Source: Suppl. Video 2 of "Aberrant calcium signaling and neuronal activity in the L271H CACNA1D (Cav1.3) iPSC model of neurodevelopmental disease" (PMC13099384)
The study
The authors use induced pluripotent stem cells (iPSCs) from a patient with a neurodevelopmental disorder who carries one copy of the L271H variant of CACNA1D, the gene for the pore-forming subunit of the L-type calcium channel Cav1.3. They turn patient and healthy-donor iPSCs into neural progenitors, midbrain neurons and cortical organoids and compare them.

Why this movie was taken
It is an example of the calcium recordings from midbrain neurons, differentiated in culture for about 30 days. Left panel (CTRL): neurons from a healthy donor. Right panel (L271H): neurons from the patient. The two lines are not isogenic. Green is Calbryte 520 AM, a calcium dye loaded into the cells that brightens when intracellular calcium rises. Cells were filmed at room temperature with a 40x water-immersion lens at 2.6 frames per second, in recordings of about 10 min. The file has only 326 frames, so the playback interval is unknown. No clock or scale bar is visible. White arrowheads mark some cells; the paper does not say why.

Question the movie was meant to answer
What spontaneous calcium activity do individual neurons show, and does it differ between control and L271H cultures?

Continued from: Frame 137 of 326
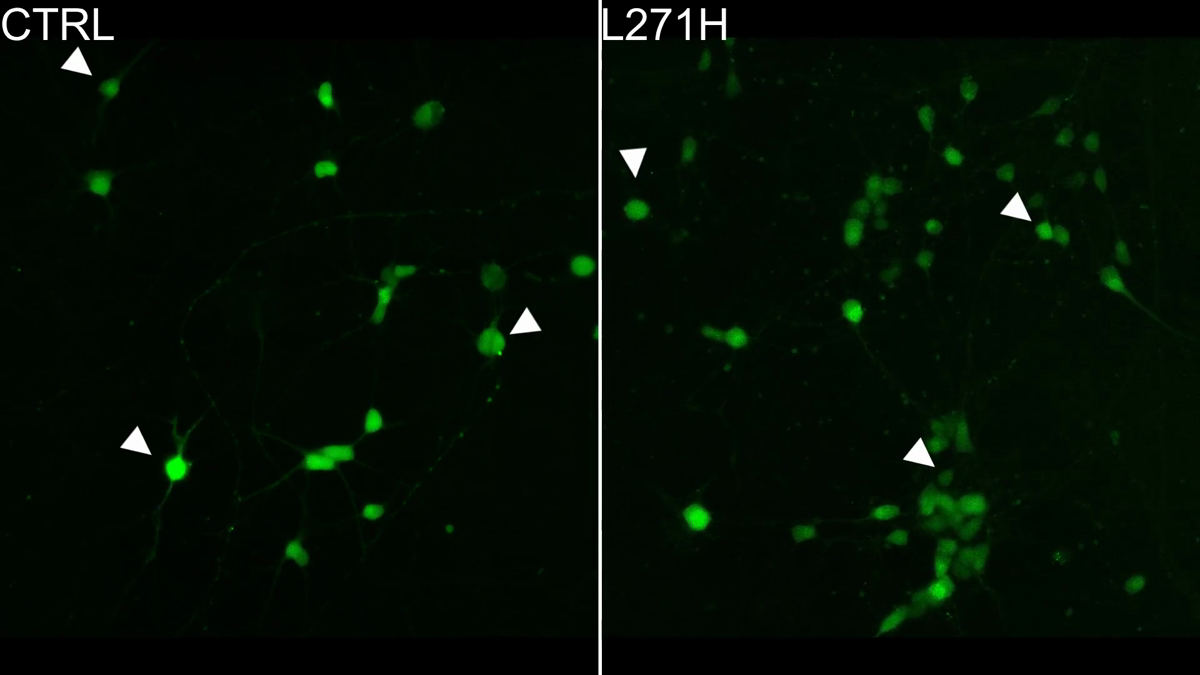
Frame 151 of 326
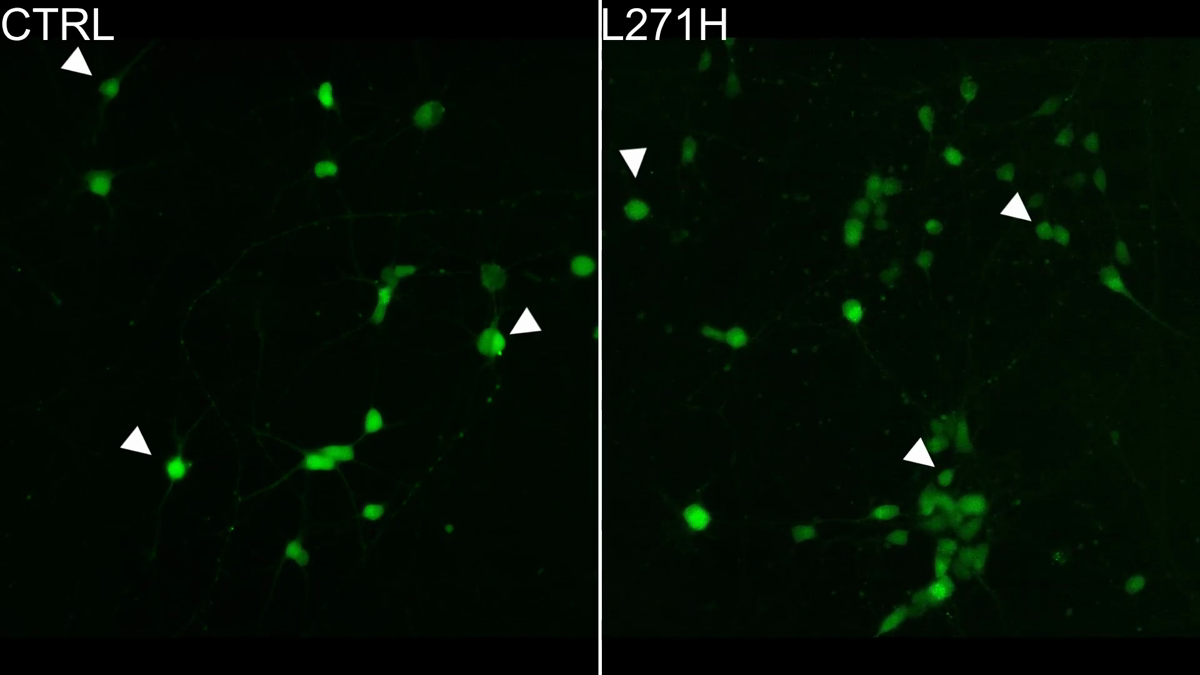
The right-hand marked control neuron fires a dense run: it steps up at frames 143, 147 and 151, each time before the previous load has cleared, so calcium climbs on its brighter side. Because only that side brightens, with a dividing line beside it, two overlapping cells with one active remain the best reading. This resembles a series of bursts too close together for pumps and exchangers to keep up.

The branched, marked control neuron clears its frame 137 load, with neurites empty by 139 and soma low by 145, then fires in one step at frame 146 and is low again by 151. The bilobed soma peaks near 140 and then rests, draining until 151, while the right-hand cell is busiest. Control cells thus speed up and slow down independently.

In the patient culture, the paired neuron clears its calcium by about frame 144 and again matches its silent neighbour. The cluster-edge neuron then fires, brightening from frame 150 to 151 by about 80%. The two patient cells peak apart here, so the closeness of their events near frames 10 and 70 was probably chance.

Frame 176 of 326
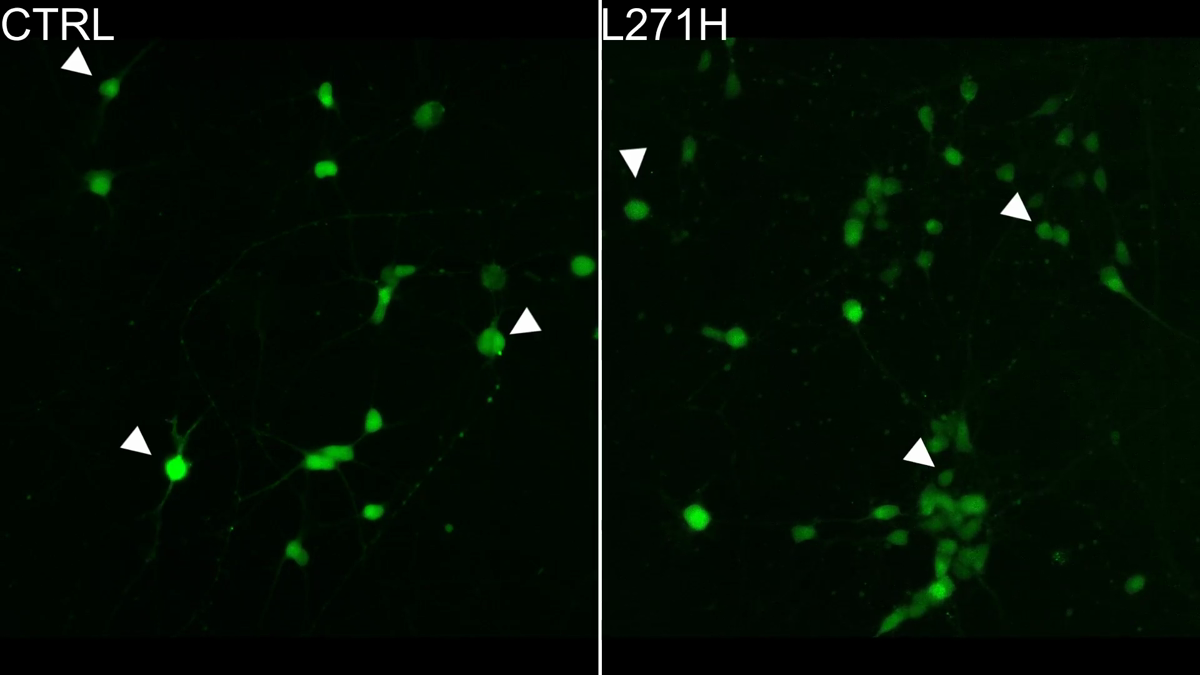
The branched, marked control neuron keeps bursting irregularly, at frames 157, 163 and 175. Its neurites are empty again by 159 while the soma is still bright, and the frame 163 burst starts before the soma has recovered. It then rests until 175, so the spacing swings from 6 to 12 frames. That again suggests that varying drive, rather than clearance, sets the timing.

The right-hand marked soma ends its dense run with a last step at frame 156, then drains for about 15 frames to a low level before firing again at 172. Its full recovery shows that the earlier build-up came from repeated influx, not failed clearance. The bilobed soma resumes, loading near frames 153, 161, 166 and 175. A small unmarked control soma fires at 167 and 173.

In the patient culture, the cluster-edge neuron clears its frame 151 load and fires again at frames 168 to 169, nearly doubling, about 18 frames later. A dim unmarked patient neuron brightens at 175. The other two marked L271H neurons show no rise. Neither culture shows a synchronous network event.

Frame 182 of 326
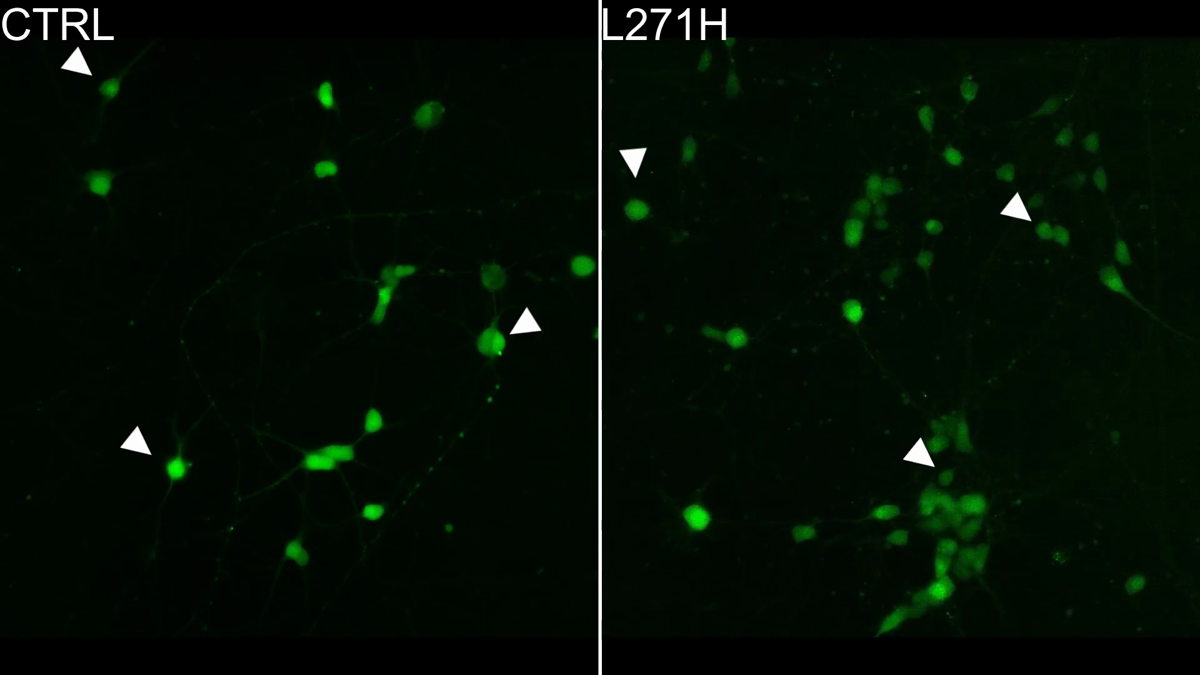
The branched, marked control neuron is only clearing calcium in this interval, and no new burst interrupts its recovery. Its branches lose most of their signal within one or two frames of frame 176, while its soma dims more gradually and is low by about frame 180 to 182. This uninterrupted decay agrees with faster clearance in thin neurites, where pumps and exchangers serve a small volume. One caution applies: the soma was near the display limit at its peak, which could hide its first decline and exaggerate its lag behind the branches. The whole recovery takes about five frames, roughly 2 seconds if every recorded frame was kept or 9 if the file spans the full recording.

Other control cells fire meanwhile. The right-hand marked soma clears its last load to frame 180, then steps up at 181 and 182, and a small unmarked soma fires at 180. The bilobed soma drains throughout. The branched cell's rest is therefore its own, not a culture-wide pause.

In the patient culture, the cluster-edge neuron is still clearing its frame 169 load, and the other two marked cells stay at baseline.

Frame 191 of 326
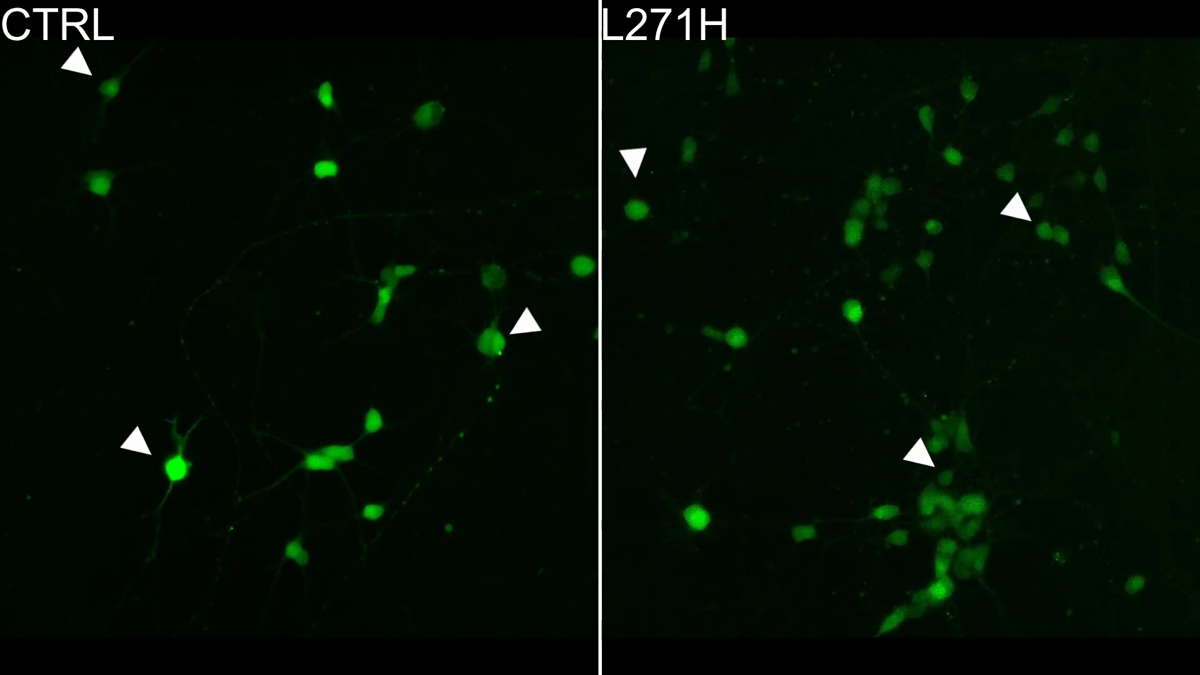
The branched, marked control neuron rests through frame 188, then fires another burst: its soma and branches brighten together in the single step to frame 189, about 14 frames after its previous onset. The soma is brighter still at frame 191 while the branches remain fully lit. Because these branches usually lose much of their signal within one or two frames, influx probably continued past the onset, as in a sustained spike train with calcium still accumulating in the soma. The cell had been back at its low level for several frames beforehand, so the pause again points to varying drive rather than slow clearance.

The bilobed control soma fires twice, loading at frames 183 to 184, draining to 188, and loading again by 190 to 191. The right-hand marked soma peaks at frame 183, clears much of that load, and rises slightly at 189. Three control cells are thus bright together near frame 189 to 191, but the earlier events were out of step.

In the patient culture, the cluster-edge neuron shows only a small rise near frame 183, and the other marked cells stay at baseline.

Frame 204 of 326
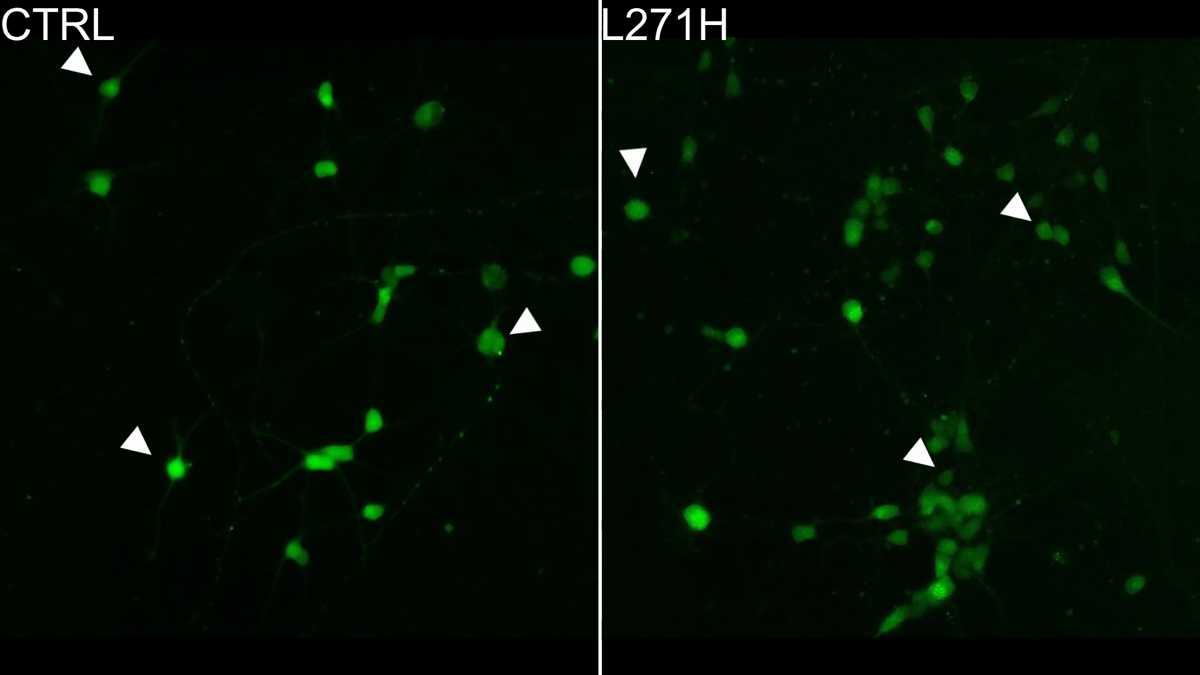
The branched, marked control neuron fires again before it has cleared its frame 189 load. Its branches fade by frame 193, its soma is only partly recovered at 196 to 197, and at 198 soma and branches brighten together; both have dimmed by 204. The branches fill nearly as strongly as before, so this second burst was not much smaller. Refiring nine frames on, with the soma still loaded, again points to drive rather than clearance as the pacemaker of these events.

The bilobed soma drains from frame 191, takes a further small load at 195, then empties to its low level by 204. The right-hand marked soma simply clears over the whole interval, and the upper marked soma begins a rise at 203. The bilobed and right-hand cells share a long fall, yet the branched cell fires through it, so their recoveries are not a common pause.

All three marked L271H neurons stay at baseline, while a dim unmarked patient neuron brightens at frame 203. The contrast in this interval is in tempo, not in the ability to fire.

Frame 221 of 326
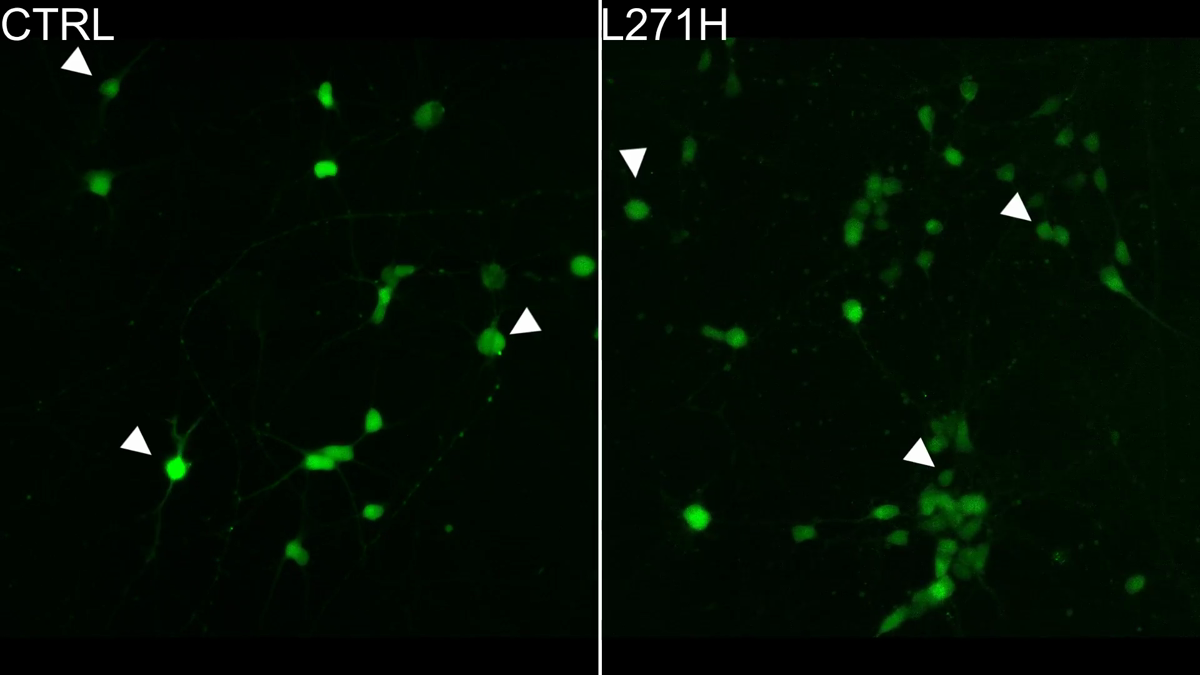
The paired L271H neuron fires strongly. It climbs from frame 205, is about 75% brighter by frames 211 to 212, and is back near baseline at 218. Its load builds over several frames and lasts longer than most control events, which fits a sustained spike train, perhaps with store release. The cluster-edge neuron shows only a small, slow rise near frames 214 to 219, and the round neuron stays at baseline. An elongated unmarked patient neuron also loads from about frame 208 and stays high.

Control neurons are active, each at its own tempo. The branched, marked neuron loads soma and branches at frame 208, loses its branch signal first, is low by 218 and fires again at 221, a gap of 13 frames. The bilobed soma loads at 205, 211 and 218 to 221. The right-hand marked soma rises at 207 and more strongly at 217 to 218, on one side only. The upper marked neuron makes its largest rise so far, building from 203 to 210 and clearing by about 217. Their onsets are scattered, so shared brightness at frame 221 may be coincidence.

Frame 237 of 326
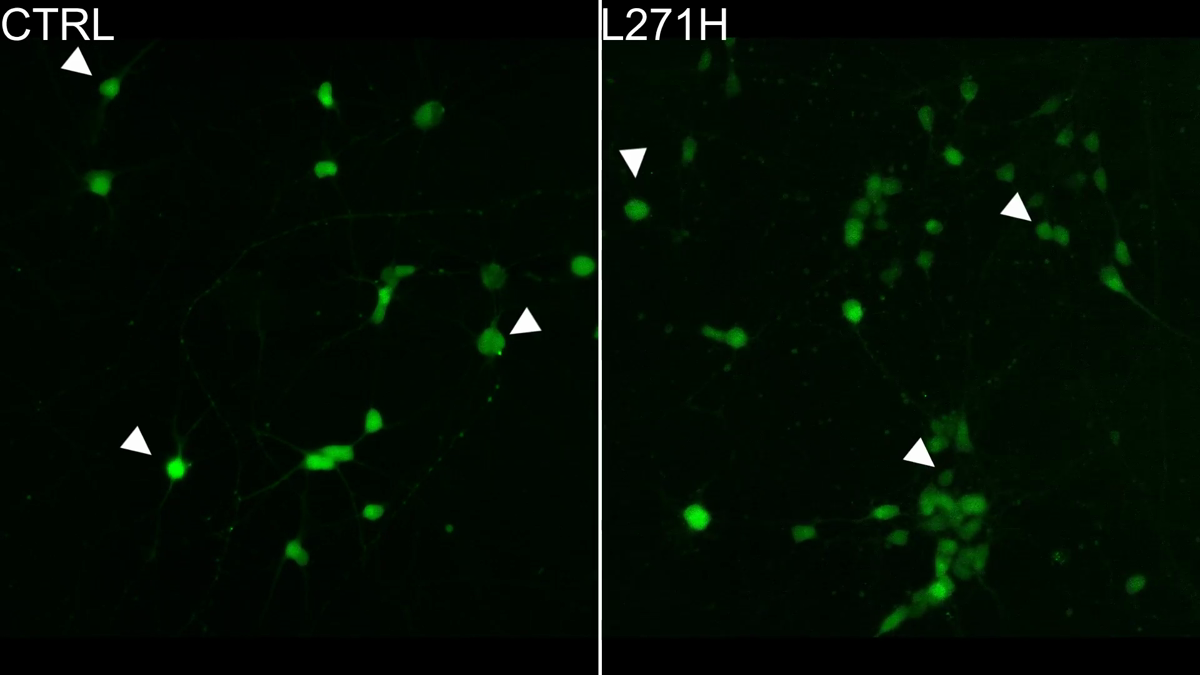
The round L271H neuron fires for the third time. It brightens by about 45% from frame 221 to 223, then declines over several frames and is near baseline by 231. More than 100 frames separate this event from its last, so this cell's silences are very long compared with its transients. The paired and cluster-edge neurons stay at baseline, and an unmarked teardrop-shaped patient cell recovers from a slower rise.

The branched, marked control neuron clears its frame 221 load, with branches mostly empty by 223 and soma low by 228, then fires a close doublet at 229 and 232. Its branches dip at 231 and refill, while its soma only accumulates, then both fade by 237. The neurites thus resolve two bursts that the slower soma merges.

The bilobed soma drains to a low level by frame 229, takes a rise at 230 to 231 and drains again. It falls at about the same rate as the branched soma, halving in roughly four frames, so nothing suggests slower clearance. The right-hand marked soma fires at 228, and the upper marked soma has several small rises, the last near 236 to 237.

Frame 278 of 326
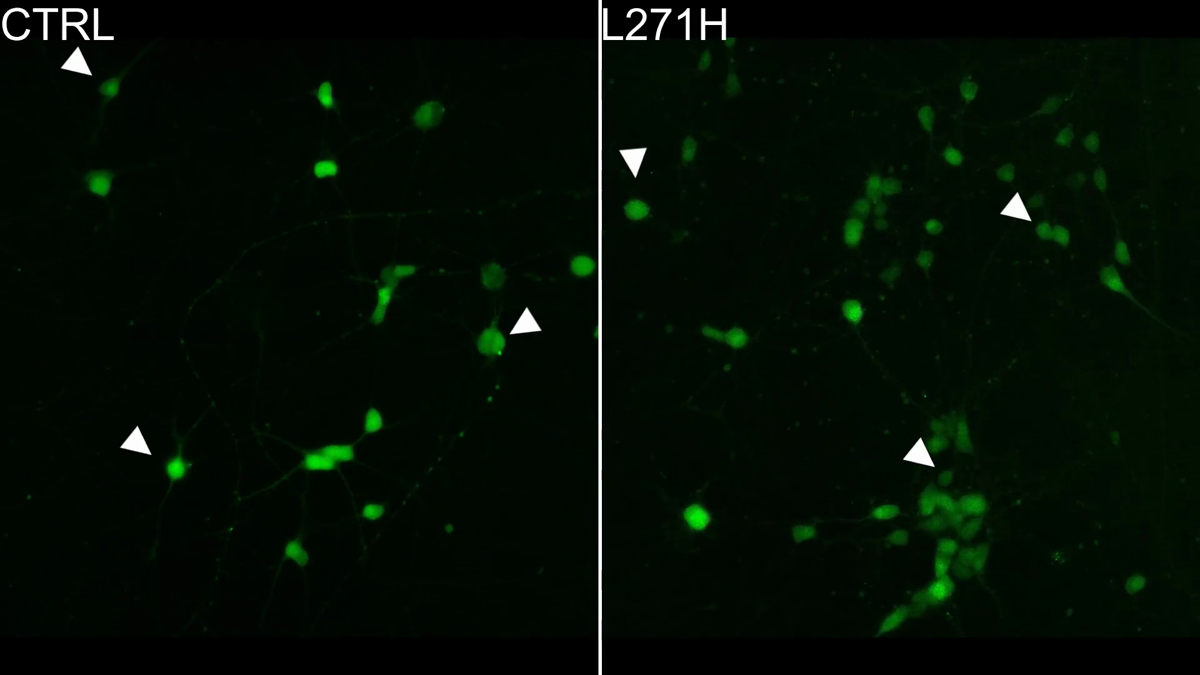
All three marked L271H neurons fire, one after another. The paired cell rises by about 60% from frame 238 to 241, the round cell by about 30% at 247 to 250, and the cluster-edge cell by about 50% at 252 to 253. Each recovers while the others are quiet or just starting, so they keep separate time. The round cell fires about 25 frames after its last event, far sooner than before, so its interval is not fixed.

The branched, marked control neuron fires its densest run, with branch signals at frames 243, 246, 248, 254, 260 and 265. The branches drop between bursts while the soma stays loaded, so calcium sums there when bursts come closer than its clearance time. Then the cell falls silent and its soma drains to its lowest level yet by 278. Accumulated calcium might open calcium-activated potassium channels and impose such a pause, but nothing here reports that.

The bilobed soma continues through both phases, with rises near 239, 247, 256, 268 and 275. The right-hand marked soma fires near 243, 250, 262 and 268 to 272. The branched cell's pause is therefore private.

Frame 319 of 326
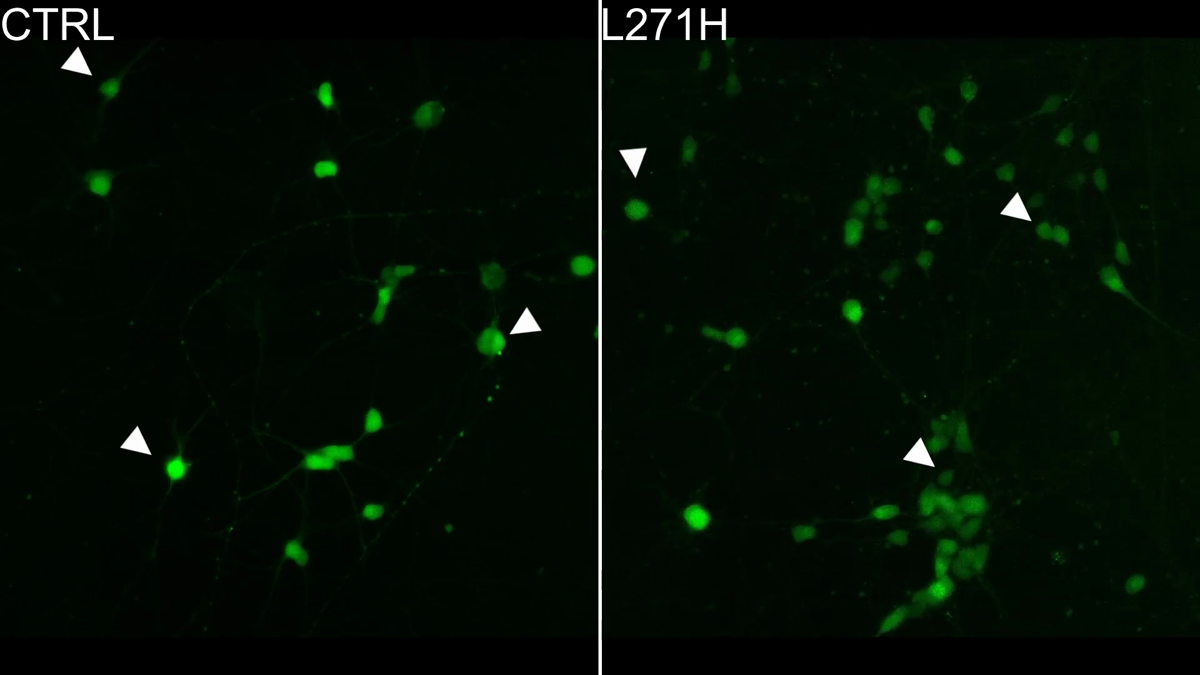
The branched, marked control neuron ends a long silence. It stays at its lowest level through frame 292, about 28 frames after its last onset, then fires at 293, 303, 313 and 315. The first bursts fill soma and branches and clear fully; the last two come so close that the soma is still draining at frame 319, with its branches already empty. A rest three times its usual interval followed by ordinary bursts means that drive was withdrawn and restored; calcium handling was not lost.

The bilobed soma cycles through that silence, loading near frames 283, 294 and 300 to 303, again at 312, and starting once more at 319. The right-hand marked soma fires at 293, at 304 to 308 and at 318, each on its brighter side. It fires with the branched cell at 293 but not at 313, so the match is probably chance.

In the patient culture, the cluster-edge neuron fires at frames 282 to 283, about 45% brighter, and clears by about 295; a faint rise near 314 is doubtful. The paired and round neurons stay at baseline. Marked patient cells remain active, only at longer intervals.

